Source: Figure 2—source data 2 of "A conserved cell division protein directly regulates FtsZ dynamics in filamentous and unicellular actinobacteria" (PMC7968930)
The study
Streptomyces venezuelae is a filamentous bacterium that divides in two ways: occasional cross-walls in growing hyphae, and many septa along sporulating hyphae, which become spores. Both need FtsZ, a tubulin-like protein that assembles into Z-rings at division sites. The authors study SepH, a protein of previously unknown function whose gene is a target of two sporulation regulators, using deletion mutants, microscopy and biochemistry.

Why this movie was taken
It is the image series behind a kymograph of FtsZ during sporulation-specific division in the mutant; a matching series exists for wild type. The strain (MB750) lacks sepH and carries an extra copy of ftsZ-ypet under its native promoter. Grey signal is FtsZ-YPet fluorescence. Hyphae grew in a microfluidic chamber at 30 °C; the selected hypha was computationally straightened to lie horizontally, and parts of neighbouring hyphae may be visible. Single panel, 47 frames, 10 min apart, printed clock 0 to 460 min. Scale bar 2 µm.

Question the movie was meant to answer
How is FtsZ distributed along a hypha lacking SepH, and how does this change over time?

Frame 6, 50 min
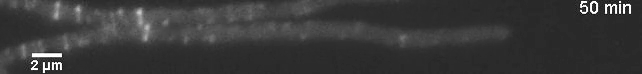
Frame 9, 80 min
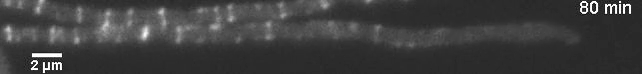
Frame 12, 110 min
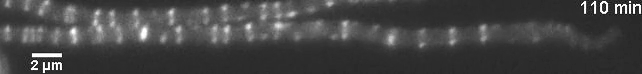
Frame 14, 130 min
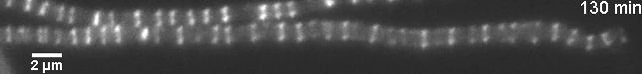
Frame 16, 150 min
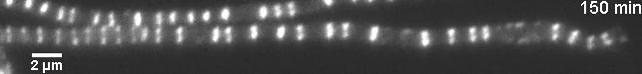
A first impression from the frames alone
The early compact FtsZ focus may mark a cross-wall that splits the hypha into two compartments with separate division clocks. Seen: a near full-width, very bright assembly stays at one position from about 50-60 to 140 min, while bands around it come and go. Later that place falls near a step in behaviour. At 170-180 min rings on the base side are dim and two-edged, while the first strong rings toward the tip are already compact and bright. At 310-340 min the base side still has an orderly ladder, while the tip side is mostly patches. Late maturation and late loss therefore share nearly the same border. Established: vegetative cross-walls divide Streptomyces hyphae into compartments. Inference: this focus was a cross-wall ring, and the closed septum stops FtsZ or developmental state from equalising. This would explain why basal rings outlast apical ones without an age gradient. The notes read the focus as a filament cluster. A dim ladder crosses the border at 360 min, so the step is not absolute.

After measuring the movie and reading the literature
Early ring divides fast and slow spore-ring zones
In one filament of a Streptomyces mutant, an unusually early division ring, probably a cross-wall, sits where spore-division rings change from brightening fully by 160 minutes to mostly brightening fully about 40 minutes later, although the late ones did not start late.

Streptomyces makes occasional cross-walls during growth and ladders of Z-rings when it sporulates. The finding says that one early ring in a sepH mutant was a cross-wall, and that the two sides then ran on separate division clocks.

The tests that would settle this are missing. There is no wall dye and no photobleaching, the inter-ring signal step in this hypha is inconclusive, and the strongest terminal DIC notch lies about 1 um tipward of the ring. What follows on mechanism is inference.

The early ring is real: full width, compact and clipped by 60 min. So is a step in late maturation. All 18 tip-side rings reach 80% of peak at 140-160 min; 8 of 9 base-side rings do so at 190-230 min, the ninth being a weak transient. The best break is the interval that contains the early ring, and it beats a gradient. All 16 neighbour rings in the same columns show no step, so optics are not the cause.

But it is not a simple late clock. At half-maximum the two sides do not differ, and at a low fixed brightness base rings come first. Some base rings flash early. Base rings therefore start as early or earlier and complete late. Nor does loss switch at this place: its best break is a few rings further basal. The original claim of a shared border for maturation and loss fails. Basal rings are also closer together, which could slow them; five equally close tip rings are not slow, which weakens that rival without excluding it.

That the early ring is a cross-wall is supported by comparison. In one wild-type hypha and two mutant hyphae, an early compact ring became the exact edge of the ladder, and signal on its two sides diverged strongly. Published kymographs show an early line at the ladder edge in 4 of 4 wild-type and 2 of 4 mutant examples, by eye. In all three hyphae that I traced, though, one side had no ladder, so a two-sided lag repeats in 0 of 3.

Figure 2D plots this hypha and shows the delayed bright phases unmarked; I found no text on them. Ring spacing, FtsZ level and strain data do not address it. The nearest paper I opened, on SepX, links cross-walls to coordinated sporulation and to ladders within the tip compartment. What remains new is a single hypha with ladders on both sides of an early ring and a 40 min step in completion only. Many such hyphae, with a wall dye, would be needed.

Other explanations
(a) Filament cluster or stalled early ring without a wall, border by chance: for - no dye, no DIC notch there, unclear signal step; against - circular-shift rank 1 of 27 and look-alike rings at ladder edges in 3 of 3 traced hyphae. ~15%.
(b) Base rings are an older or different ring population that starts early and compacts slowly, without compartment control: for - early start, late finish, earlier bursts; against - sharp 80% step and no trend within either side. Can act together with a wall. ~15%.
(c) Dense basal rings share FtsZ and mature late: spacing 15.3 px (base) vs 25.7 px (tip), and spacing correlates with timing overall (rho -0.54, p=0.003), so not excluded; against - no correlation within either side (0.07, -0.31), and 5 of 5 closely spaced tip rings (16-17.5 px) mature at 150-160 min like the rest. ~8%.
(d) Smooth gradient along the hypha: against at 80-90%; ring x=133 next to the focus is the latest. ~5%.
(e) True border one ring tipward at x~158: for - DIC notch, sigmoid centre ~156; against - ring 158 matures with the tip. ~8%.
(f) Optical artefact: against - 16 of 16 neighbour rings show no step. ~3%.

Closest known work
Nearest, opened (passages and one long section): PMC8748795 (SepX, 2022). Same: near-synchronous ladder within the WT tip compartment, ladders throughout the mycelium when cross-walls are missing, cross-walls needed for coordinated development. Differs: no per-ring timing on both sides of one septum in the parts read. 
PMC7968930 (source, opened): ladders in tip compartments, cross-walls as separators; no timing across a cross-wall. 
PMC4852455 (ParA/ParB, opened, passages): Z-ring timing per hypha; rare septa delimit compartments; no border timing in passages read. 
PMC4990651, PMC4909990 (abstract openings in search only): vegetative cross-membrane compartments. 
Schlimpert 2016 and 2017, cited by the source, were not found or read. 
Left as new: one hypha with ladders on both sides of an early ring and a ~40 min step in late maturation only.

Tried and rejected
Half-rise as clock: no base delay. Low absolute threshold: reverses the order, base earlier. An absolute level of 150 was uninformative for the break (two dim rings never reach it), and 90 and 120 gave no side difference. Half-fall as border marker: breaks at x=74/87. Barrier test by inter-ring signal in the main hypha: inconclusive. DIC notch as proof of septum at the focus: offset ~1.1 um. Core/edge compaction index: not discriminating. Automatic centreline failed at the scale bar, fixed by hand. No repeated frames.

